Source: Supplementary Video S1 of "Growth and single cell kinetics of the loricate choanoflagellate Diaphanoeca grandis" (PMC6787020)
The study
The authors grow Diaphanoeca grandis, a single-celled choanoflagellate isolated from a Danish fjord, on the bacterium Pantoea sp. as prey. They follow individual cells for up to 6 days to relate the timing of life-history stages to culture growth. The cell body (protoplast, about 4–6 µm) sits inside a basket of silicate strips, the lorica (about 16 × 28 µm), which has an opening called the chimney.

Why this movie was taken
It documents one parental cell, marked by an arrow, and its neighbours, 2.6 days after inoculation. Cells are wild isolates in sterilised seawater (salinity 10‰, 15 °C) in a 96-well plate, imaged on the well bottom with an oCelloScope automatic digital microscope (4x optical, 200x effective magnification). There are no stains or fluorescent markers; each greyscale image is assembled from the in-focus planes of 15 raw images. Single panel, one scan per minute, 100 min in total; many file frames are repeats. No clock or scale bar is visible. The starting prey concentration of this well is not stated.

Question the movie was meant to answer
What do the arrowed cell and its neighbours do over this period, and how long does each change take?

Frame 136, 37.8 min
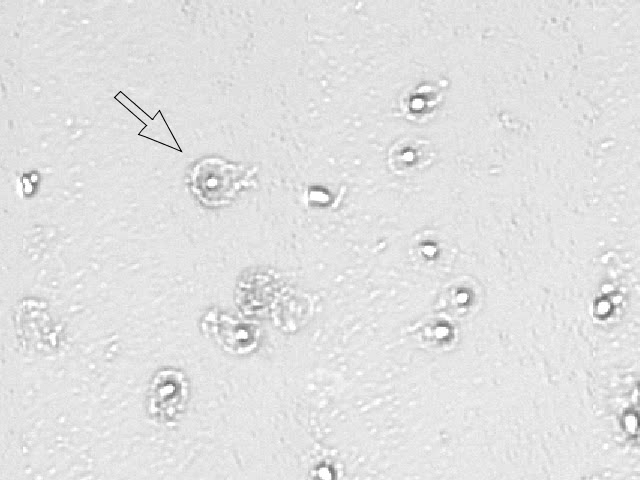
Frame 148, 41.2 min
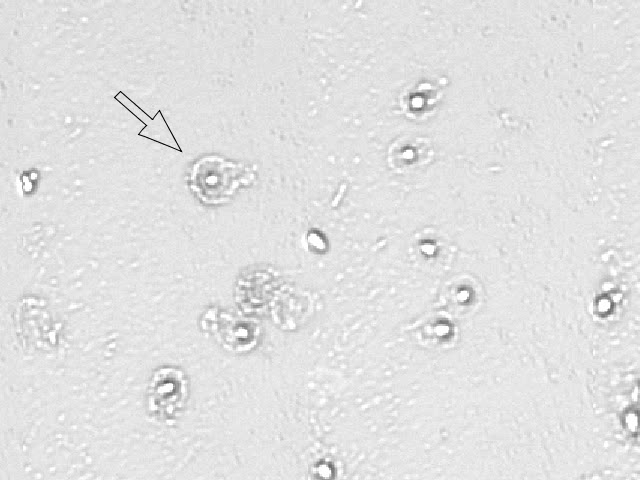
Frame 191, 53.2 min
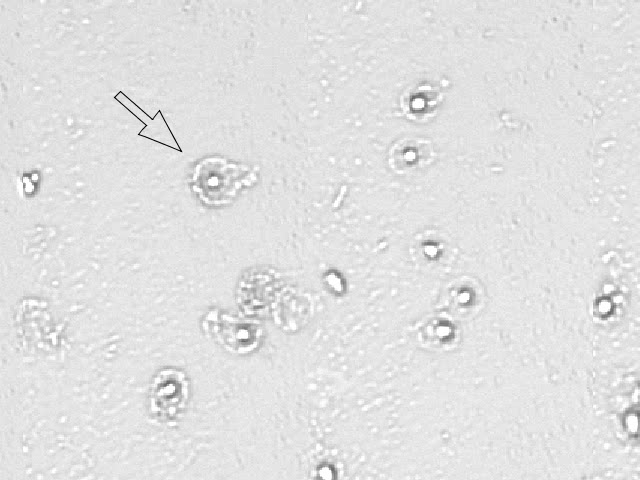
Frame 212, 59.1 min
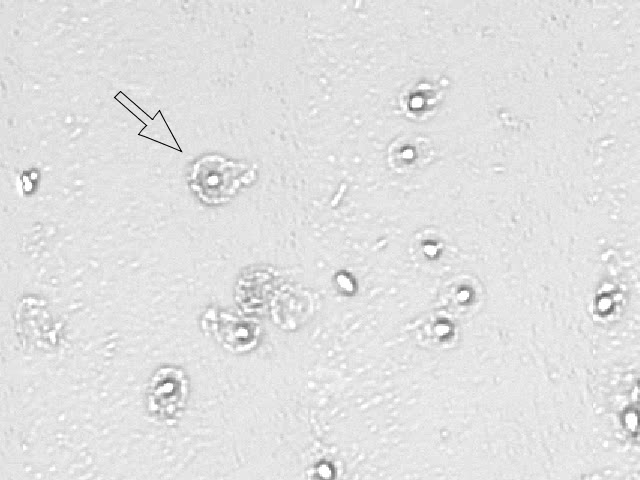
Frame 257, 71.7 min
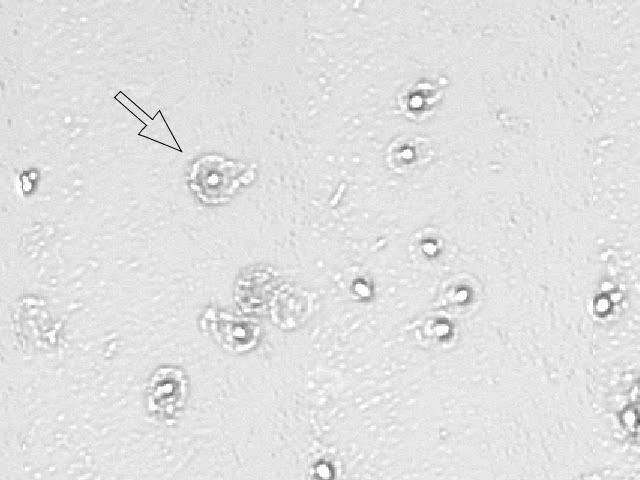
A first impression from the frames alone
The nearly stalled juvenile keeps its long axis for about 30 min and drifts slowly along it. Seen: the juvenile's axis changes strongly between scans from 34 to 39 min. From 39.8 to 71.7 min it stays within a limited range of the same diagonal. Single steps wander and reverse, but the net displacement is several body lengths in one direction, roughly parallel to the axis. This qualifies the earlier notes, which judged individual steps to have little common direction. Inference: a free cell of a few micrometres should lose its orientation by thermal rotation within several minutes, so holding it for half an hour suggests weak adhesion, a trailing tether, alignment by gentle flow, or very slow directed motility. Net translation alone could still be diffusion, so the retained orientation is the stronger clue. A slow, surface-associated searching phase before assembly would be a distinct juvenile behaviour.

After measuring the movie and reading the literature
Daughter cell creeps steadily, trailing its mother strand
After leaving its mother's silica basket, a young choanoflagellate kept its long axis on one line for about half an hour while creeping slowly outward and trailing the thin strand that still joined it to its mother.

Two tests needed to name a cause are missing: no movie shows a strand being cut, and there are no dead cells for comparison. The nearest substitute went against the simple tether idea. In the second movie a cell that had abandoned its lorica, with no mother attached, also held its axis (84 degrees, SD 5.9, 8 samples) while drifting roughly along it.

What is seen is firm for a small number of cells. In the main movie the daughter leaves its mother's lorica, moves fast and turns (axis 30, 3, 12, 39 degrees in successive scans). It then slows, and over 31 scans keeps its axis near 56 degrees, SD about 6, while moving 80 px, about 26 micrometres, outward. Drift along the axis is clear (t = 4.7); drift across it is absent, although jitter is larger across than along. Well-tracked stationary neighbours jitter under 1 px. A tethered daughter in the second movie does the same, going the other way, so 2 of 2 tethered daughters agree and common flow is unlikely.

Both carry a thin strand from the rear. In the main movie it appears when images are centred on the cell: 234 degrees, twice the strongest of 200 cell-free controls, and at 234, 234 and 231 degrees in three separate windows. An earlier, less clean control was not passed.

The source paper already names this line. Fig. S8 marks it on this same daughter as the cytoplasmic strand to the mother, which did not break. Fig. S9C-D plot its path and low speed, the text says bare cells glide rather than swim, and Fig. S6B draws gliding along the long axis. The first reader's trailing tether and slow directed motility are therefore both present; a special searching phase is not supported.

What remains new is only the record of heading. The likeliest reading is a gliding, polarised cell moving along its own axis with the strand behind it. Whether the strand steers it is untested. Against an anchored tether: the strand points about 20 degrees away from the mother's chimney, the cell moves outward, one of two angle measures shows no pendulum motion, and the motherless cell held its axis. Against over-reading the hold itself: the optics make round cells look slightly elongated at similar angles, the net path is 15-20 degrees off the axis, and two further bare cells were less well aligned. Interest is low: a small quantitative addition, based on one main cell and one repeat, to behaviour the authors already described.

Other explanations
1. Imaging bias makes the axis look constant (about 12% as main cause). For: settled round cells look elongated at similar angles; the motherless cell's 84 deg, aspect 1.22, lies in that biased range, so its hold is weak evidence. Against: the main cell read 3-30 deg earlier, with aspect 1.3-1.4, and the strand lies on the same line independently.
2. Weak adhesion without propulsion (about 8%). For: held axis. Against: outward drift, t = 4.7, and scan-to-scan jitter of several px.
3. Common flow or stage drift (about 2%). Against: well-tracked stationary cells do not move and the S2 cell goes the opposite way.
4. Free thermal motion (about 1%). Against: my estimate from standard formulae is 30-60 deg rms turning per minute for a free 5-8 um sphere, against about 5 deg measured; upward-curving MSD.
5. A distinct 'searching' phase (about 2%). No observation separates it from slow gliding.

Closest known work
PMC6787020 (source, opened) is nearest: same cell, same minutes; gives gliding, unbroken strand, path and speed. Left as new: only the axis record and the cross-axis jitter.
PMC10770216 (opened): basal filopodial walking before settlement, described in detail in Choanoeca perplexa and Salpingoeca rosetta. Same: short surface movement before building a covering. Differs: filopodia and theca, no mother-daughter strand.
PMC5046948 (opened): juvenile D. grandis photographed during lorica assembly; no motion tracking.
Six searches found nothing closer, openly licensed papers only; the source's ref. 14 on the strand was not opened.

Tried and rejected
First tracker followed the parent lorica; replaced. Several hand-placed neighbour positions missed their cells; only stable ones are used. Early S2 step statistics mixed in the parent; redone. A plain average image did not show the main strand; the first control was not passed, a control from scans before the cell arrived was. My first version gave the tether as the cause at 80%; the motherless cell made me narrow this. Pendulum test depends on the angle estimator.

